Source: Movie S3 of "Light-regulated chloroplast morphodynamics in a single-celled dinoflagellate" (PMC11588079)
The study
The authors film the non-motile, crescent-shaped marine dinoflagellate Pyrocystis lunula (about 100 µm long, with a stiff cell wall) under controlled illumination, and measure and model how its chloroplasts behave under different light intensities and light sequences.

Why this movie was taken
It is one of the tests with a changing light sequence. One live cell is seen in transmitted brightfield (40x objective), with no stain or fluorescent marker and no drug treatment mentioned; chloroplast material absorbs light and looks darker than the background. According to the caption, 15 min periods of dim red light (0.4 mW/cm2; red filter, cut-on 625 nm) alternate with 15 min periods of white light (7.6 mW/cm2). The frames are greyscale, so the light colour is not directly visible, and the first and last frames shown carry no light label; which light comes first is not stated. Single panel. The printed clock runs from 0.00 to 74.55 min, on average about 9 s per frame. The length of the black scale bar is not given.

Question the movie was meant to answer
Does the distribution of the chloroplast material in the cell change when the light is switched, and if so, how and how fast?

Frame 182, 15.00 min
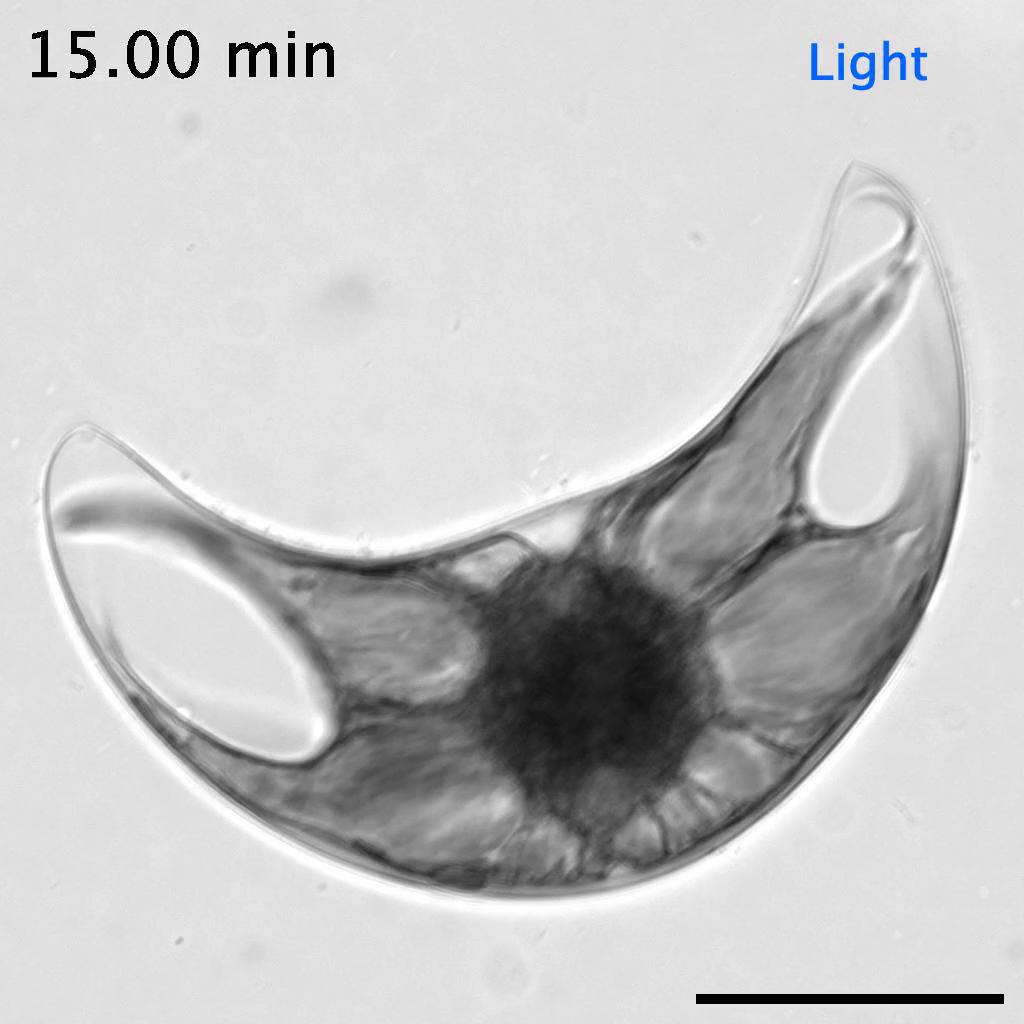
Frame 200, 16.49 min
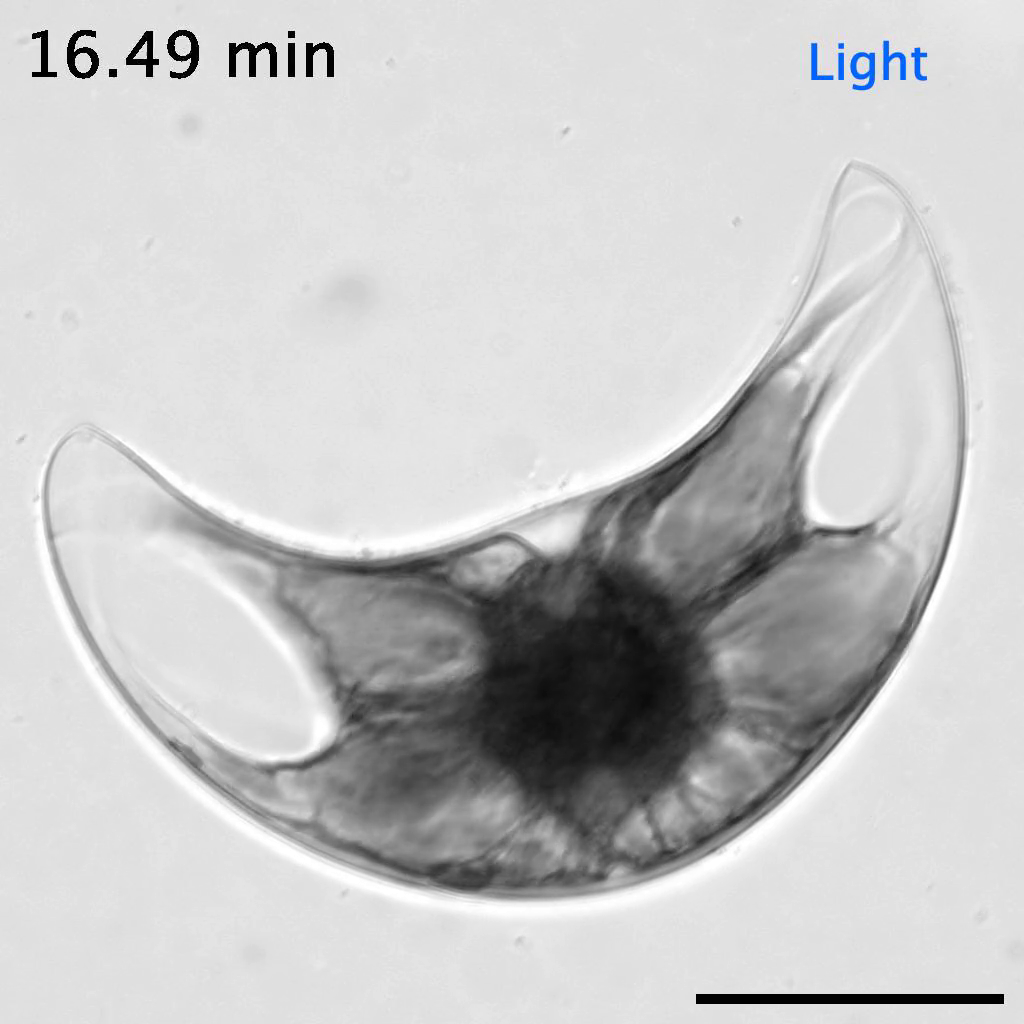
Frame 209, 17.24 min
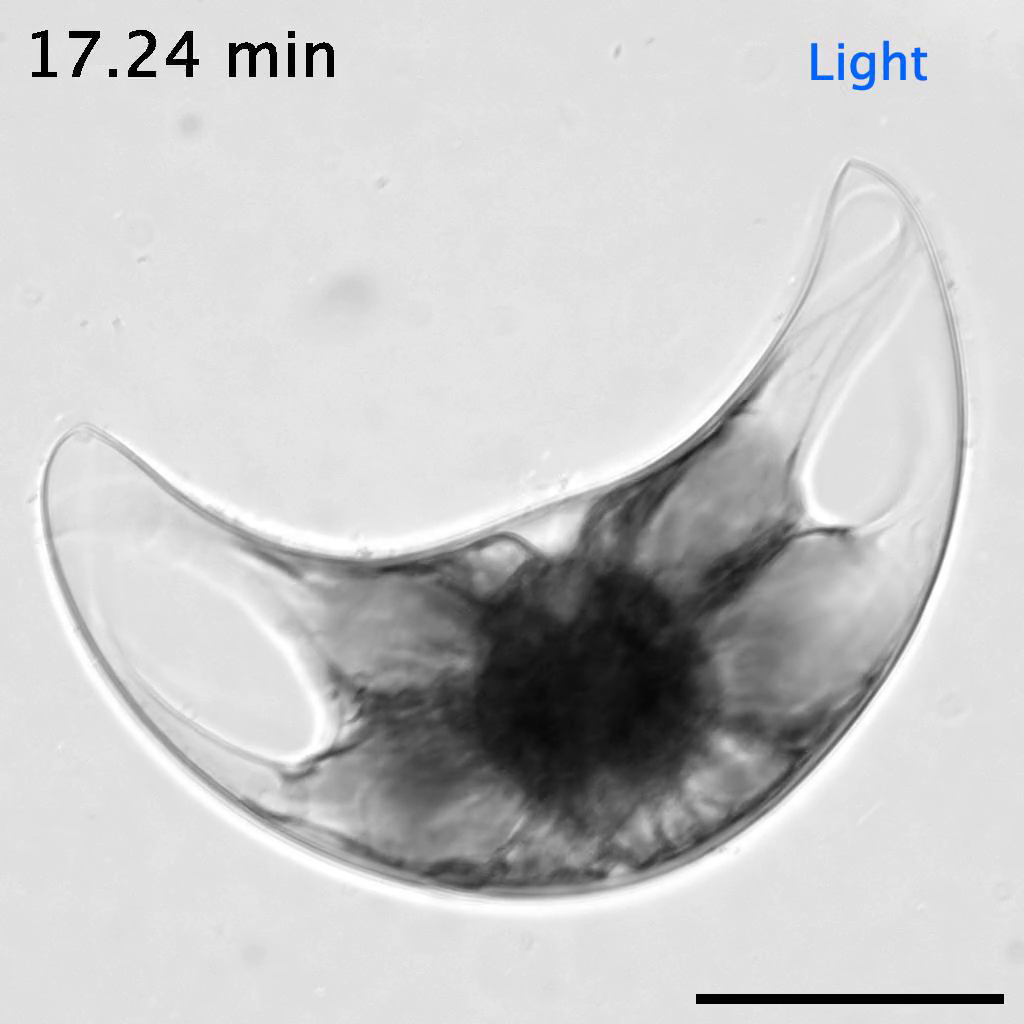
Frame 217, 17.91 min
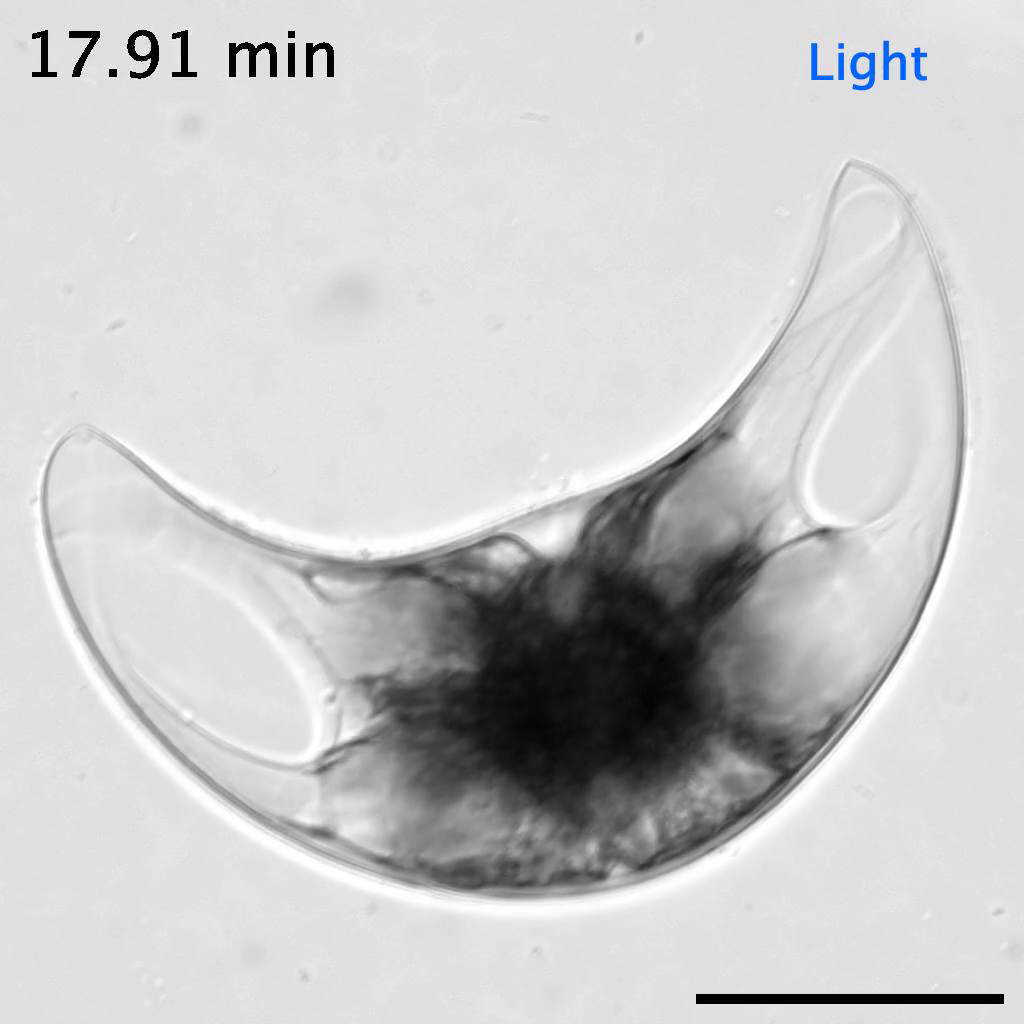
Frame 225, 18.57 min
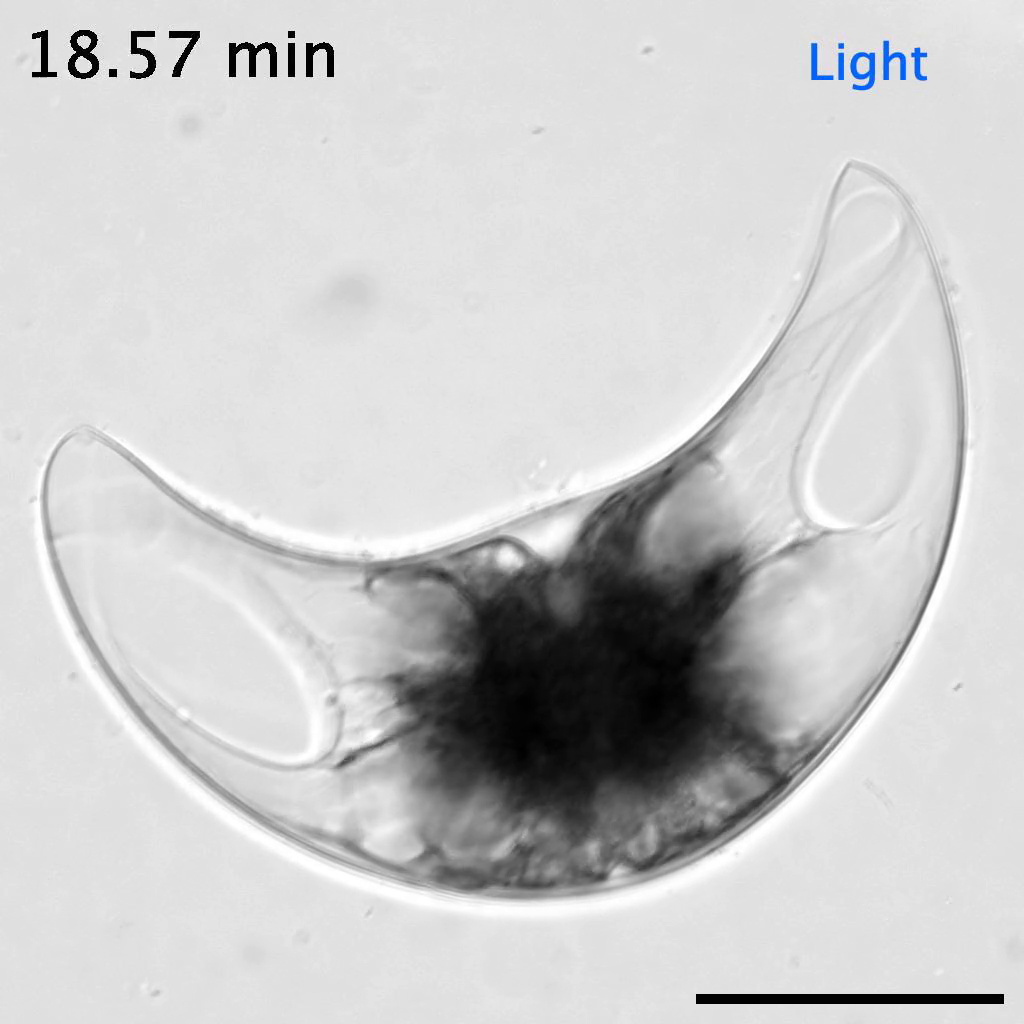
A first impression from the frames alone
The chloroplasts gather quickly and fully but re-spread slowly and incompletely, so the cell is not symmetric in time. In the frames, the cell goes from a network reaching both horns to a compact ball within about eight to nine minutes of the Light label appearing. About 44 min after the label disappears, the horn tips are still nearly empty and the mass is still larger than at the start. Established: avoidance of strong light protects plastids, while slow recovery costs light capture. Inference: the two directions are probably limited by different steps, such as active inward pulling against slow track-by-track export, or a slowly decaying light signal. The cell would then carry a memory of bright light for longer than the exposure itself and respond differently to rapid light flicker.

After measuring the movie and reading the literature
Chloroplasts gather fast, spread back slowly
In bright light this algal cell pulls its chloroplast network into a ball within minutes, but 45 minutes of dim red light do not fully spread it out again; the source paper already reports and models this difference in speed.

Missing tests first: the movie has one cell, one white pulse and no inhibitor, and stops 44.6 min into recovery. It cannot show what limits expansion, whether a second flash is answered differently, or whether recovery would finish.

When white light comes on, this Pyrocystis cell draws its chloroplast network out of both horns into a ball. In dim red light the network grows out again far more slowly. Absorbance outside the centre halves in 2.8 min and regains half in 21.8 min, reaching 64% at the end. The left horn has regained 39%, the right 25%, after losing half in 1.5 min. The dark core is 20% larger than before. Tips empty first, whereas regions next to the ball refill first.

Total red absorbance is unchanged, so pigment has not been lost. Focus does drift, but a blur matched to the loss of wall sharpness barely alters horn absorbance. The tip of the left horn is visibly empty.

The asymmetry is seen in 3 of 3 filmed cells with a recovery phase: this one, Movie S2 (roughly, because its background jumps) and Movie S6, where spread halves in about 2 min and regains half about 56 min after blue-off. All 5 curves that I count in Fig. S4C show it too.

'Incomplete' is less certain. Middle horn regions were still filling at 1-3% per minute, and Movie S6 reaches the tips again. Against this, inner regions had stopped at 57-79% of their old value, total gain had slowed tenfold, one curve in Fig. S4C is flat at about 0.93, and Movie S6 ends at 82-85% by two of three measures. I give 60% to unfinished transport and about 25% to a lasting lower spread.

The interpretation is partly supported. Two rates are seen; different limiting steps are untested. Latrunculin B blocks both directions, and weaker effects of nocodazole and BDM on expansion are called not significant. 'Memory' holds only in the sense that shape outlasts the stimulus.

The main point is in the source paper: fast avoidance and slow accumulation, separate time constants, adaptive and flicker-filter readings, and a plot of this protocol in Fig. S4C. What remains is a technical note on one cell: the supplement blames late shortfall on focus and the text cites this movie for complete expansion, yet here the horns really are short of chloroplast at 75 min. Re-measuring the Fig. S4C recordings by absorbance, and filming beyond 100 min, would test whether that generalises.

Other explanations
1. Defocus, the SI's own reason for late underestimates. For: focus does drift. Against: matched Gaussian blur is far too weak and enlarges area; total OD conserved; tip is empty to the eye. Gaussian blur is only a stand-in for real defocus with phase fringes, and the authors' segmentation was not re-run. As main cause in this cell: about 7%.

2. Lasting change in resting spread after the full 15 min exposure. For: stalled inner bins, slowing total, flat curve in Fig. S4C. Against: S6 outline returns fully. About 25%.

3. Pigment loss: total OD unchanged, about 2%. Damage to motility: not excluded, about 5%; it overlaps with rival 2.

4. Slowly decaying avoidance signal. For: bulk-fit lags of 1.7-4.1 min. Against: area starts rising within 1-2 min and refill is a centre-first front. As sole cause about 15%; not separable here.

5. Red light a poor spreading cue: not testable here. SI Fig. S5A cells put in the dark also expand slowly over about 75 min, so red is not required for slowness.

6. Display scaling: jumps take one frame; phases normalised separately. Rejected.

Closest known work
PMC11588079 (source, opened): same organism, protocol and result. Left over: only my absorbance-based check of the focus explanation and the centre-first refill profile, in one cell.
PMC5014152 (opened, passages only): Arabidopsis; after a 20 s blue pulse chloroplasts return to the dark position within a 120 min record. Same: response outlasts stimulus. Different: separate disk plastids, pulses of seconds, biphasic response.
PMC11028000, PMC4853393, PMC7084563: abstract openings only, not opened; general chloroplast relocation and a P. lunula review.

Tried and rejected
Fixed grey threshold across phases: light colour changes absorbance (total OD 111k red, 187k white in adjacent frames). S2 pulse sizes as a test of memory: background and contrast jump between phases, and a two-rate response already predicts build-up. S6 outline half-time (70 min after blue-off) jumps in steps; mask gives 53 and radius 56 min, so those are preferred; S6 brightness also changes at frame 52, shifting the radius from 66.9 to 57.8 px. Outermost right-horn bins: near baseline and affected by wall and focus. Absolute speeds: scale bar unlabelled. Exponential fits: outer OD tau 1.6 min in (lag 1.4), 11.3 min out (lag 4.1), fitted plateau 0.162 against 0.227 before; the plateau supports rival 2 but the fit ignores the still-rising horns. The first version of this report gave 80% to 'unfinished'; lowered to 60% after a check.

